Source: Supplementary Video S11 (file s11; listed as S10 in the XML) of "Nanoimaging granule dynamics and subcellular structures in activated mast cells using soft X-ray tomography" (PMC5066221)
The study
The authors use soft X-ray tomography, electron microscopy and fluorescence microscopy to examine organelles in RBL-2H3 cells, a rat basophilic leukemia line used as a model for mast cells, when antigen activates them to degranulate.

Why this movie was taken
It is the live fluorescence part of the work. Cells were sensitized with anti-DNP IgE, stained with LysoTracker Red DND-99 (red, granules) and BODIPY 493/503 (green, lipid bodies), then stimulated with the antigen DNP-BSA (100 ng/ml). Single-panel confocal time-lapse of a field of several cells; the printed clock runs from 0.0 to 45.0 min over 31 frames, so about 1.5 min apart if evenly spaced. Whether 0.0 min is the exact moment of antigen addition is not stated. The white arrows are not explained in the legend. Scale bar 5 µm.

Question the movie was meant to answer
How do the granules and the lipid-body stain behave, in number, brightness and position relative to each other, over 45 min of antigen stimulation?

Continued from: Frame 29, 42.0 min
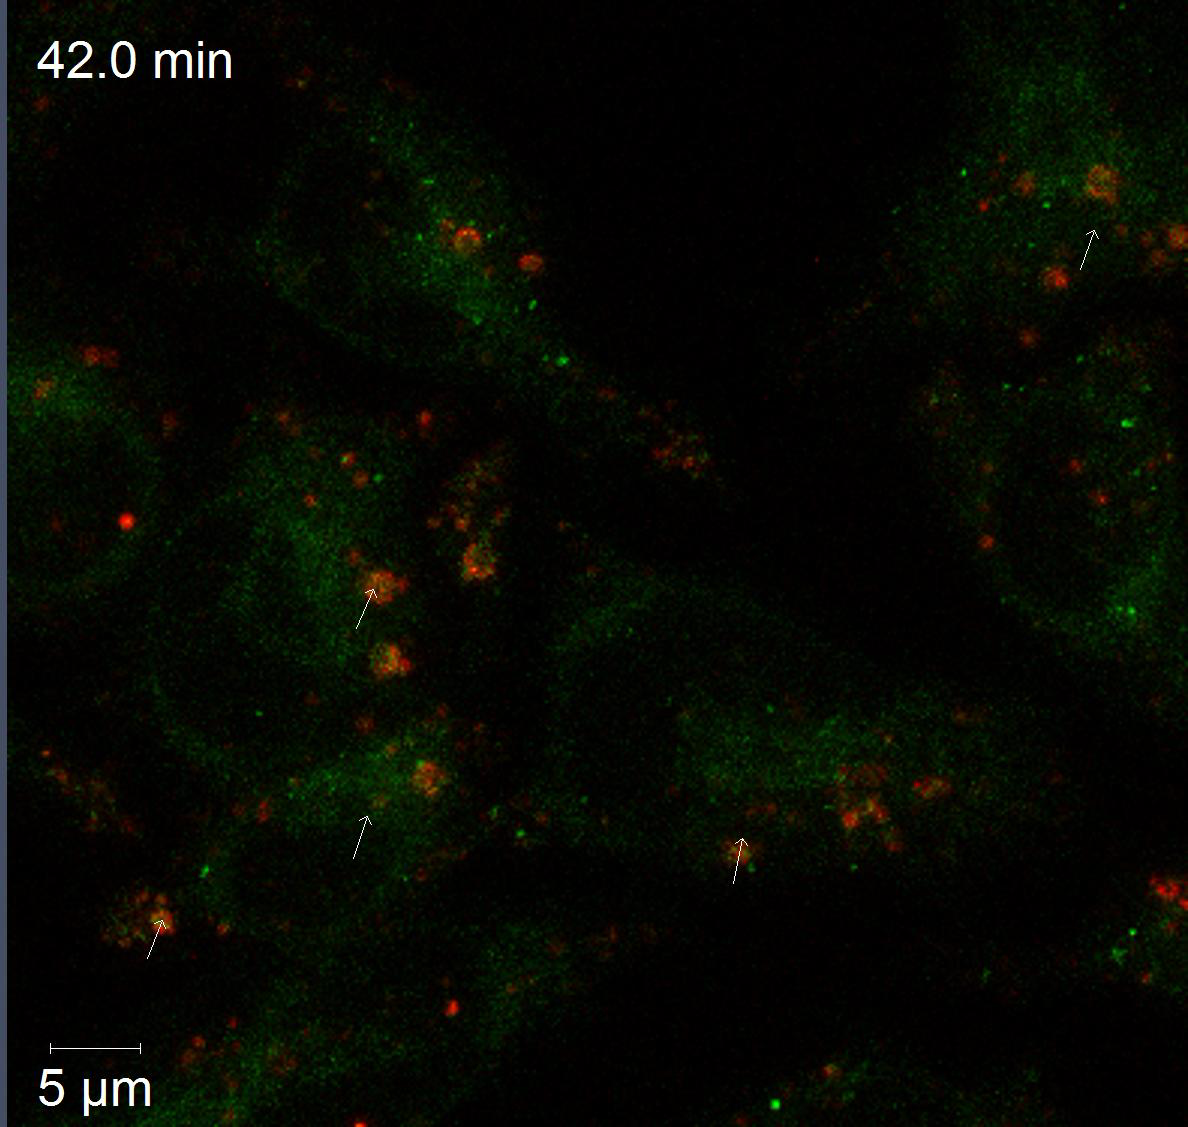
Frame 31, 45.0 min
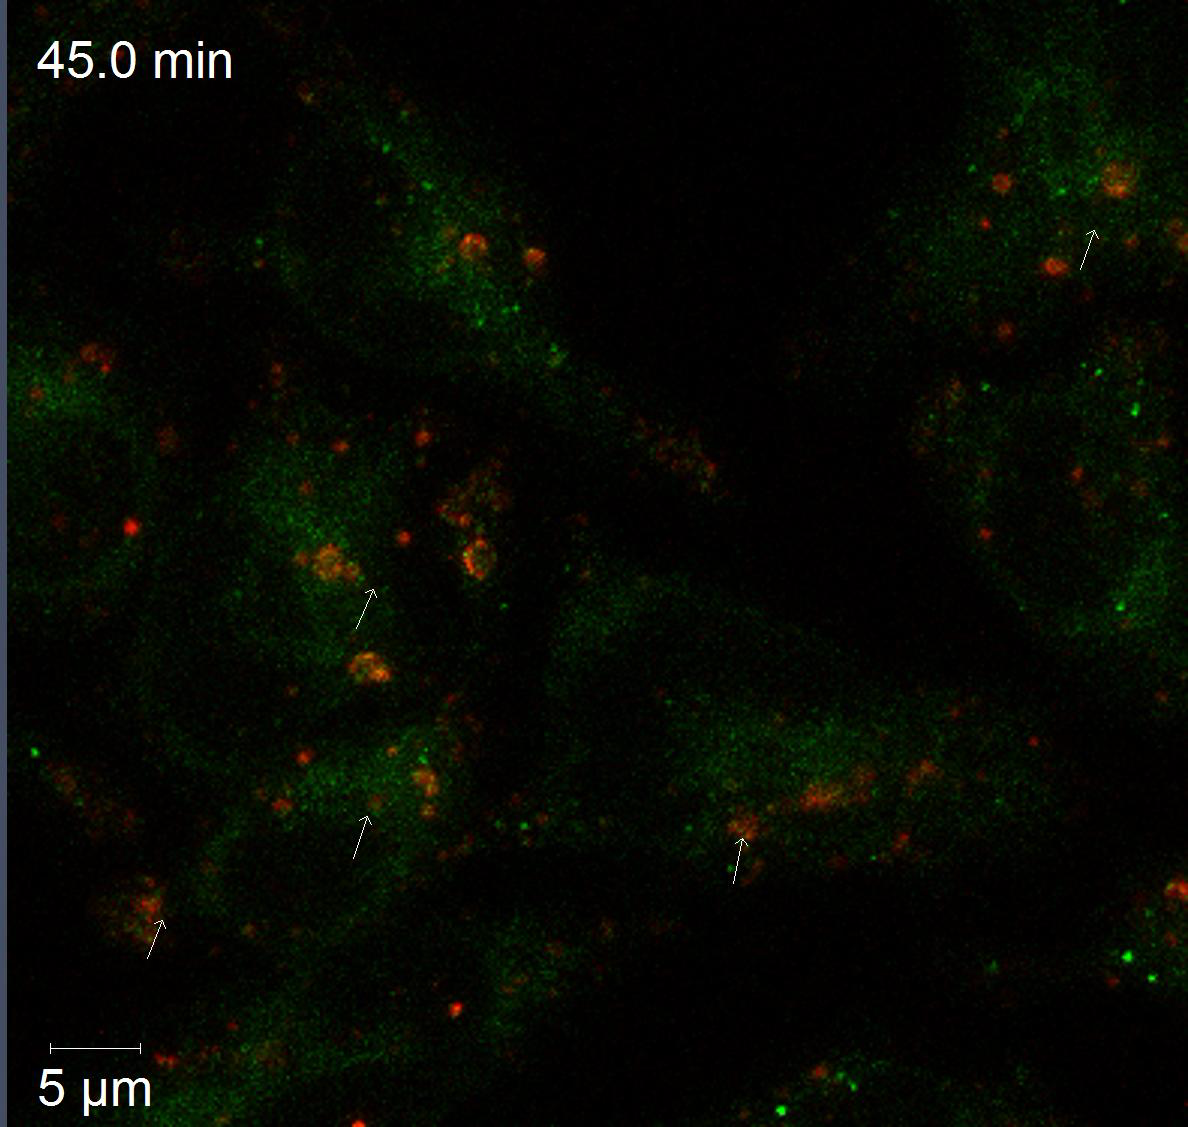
The central-left cell draws its upper large granule inward, about 3 µm in two similar steps, so the granule travels rather than settling at the surface. It is a clean ring at 43.5 min, then has a small lobe again at 45.0: another contact, not a proven merger. The lower large granule's neighbour is still a separate bead at 43.5 min, and at 45.0 the two form one elongated body. Earlier joined shapes came apart, and the recording ends too soon to test this one.

The lower-left cell's mottled body breaks up into smaller granules, so it was probably a cluster, not a fused compartment. The middle cell's large granule shifts back inward, reversing its drift toward the margin.

The left-edge cell's marginal granule still holds its acidity. Over 45 min these cells show mobile granules in reversible contact. LysoTracker fades smoothly by about a third rather than in bursts, so bleaching or slow dye loss is likelier than mass release, though brief or partial secretion could be missed. BODIPY haze ends nearly twice its starting level, and countable lipid bodies rise about threefold over the first frames, mostly by 15 min and with a dip near 22 min. Dye loading could produce much of this, so new lipid bodies are unproven.

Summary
RBL-2H3 granules are acidic secretory lysosomes. Antigen crosslinking of IgE-loaded FcεRI is known to drive calcium signalling, granule transport and fusion. Here the cells mainly move granules and bring them into contact. At 0.0 min they hold small puncta and large granules near 2 µm, with few lipid bodies. By 7.5 min, a granule in the left-edge cell reaches the margin, where it stays acidic and drifts only slowly to 45.0 min. The central-left cell's large pair touches, separates by 9.0 min, meets again, and lies about 5 µm apart by 30.0 min. Small granules join these large ones and leave again; the last joined shape, at 45.0 min, is untested. No mass emptying is visible: LysoTracker fades smoothly by about a third, through bleaching, slow dye loss, partial neutralization or some release. The BODIPY haze nearly doubles by 15 min, falls by about a quarter to 22.5 min, then recovers and ends near twice its start. Visible lipid bodies follow the same course. Dye entering internal membranes and droplets probably explains the early rise; the cause of the dip is unknown.

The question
Partly answered. Large granules persist and repeatedly meet. Detectable LysoTracker spots fall by more than half, but by only about 30% once overall dimming is allowed for, and movement through the optical section prevents a count of true losses. The left-edge marginal granule dims by roughly a third too, yet remains among the brightest. Lipid bodies clear of granules become about three times as numerous as in the first frames, mostly by 15 min, with conspicuous bright ones in the bottom and right-edge cells. Because they rise and dip with the haze, better staining could account for much of this, and formation of new lipid bodies is unproven. BODIPY lies beside or over granules at 15.0 min and over several large ones at 45.0 min. A single plane, uncertain antigen timing and no live unstimulated control leave secretion, complete fusion and antigen dependence unresolved.

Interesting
Granules shift toward BODIPY relative to LysoTracker. In several large ones the ratio rises about threefold or more, as LysoTracker falls by about half and BODIPY grows more modestly. Isolated small granules shift too but stay lower, and the left-edge granule hardly changes. This could mean internal membrane or lipid delivery, slow dye entry, or LysoTracker loss. I am fairly sure of the shift, unsure of its cause. Unstimulated and single-dye controls, plus correlative electron microscopy, would test it.

Large granules meet, separate and travel apart while remaining acidic. Reversible docking with fusion held back is possible, but stacking in depth could mimic contact. Separation of the central-left pair is moderately certain, docking less so. Fast volumetric imaging with a photoactivatable granule-content marker would show whether contents mix.

The left-edge granule reaches the margin and remains acidic for over 35 min. It may be tethered but not primed, or not a secretion-competent granule. Its persistence is fairly certain, assuming it is the same granule; its state is a guess. TIRF imaging with a pH-sensitive VAMP8 or CD63 reporter, with and without antigen, would test this.

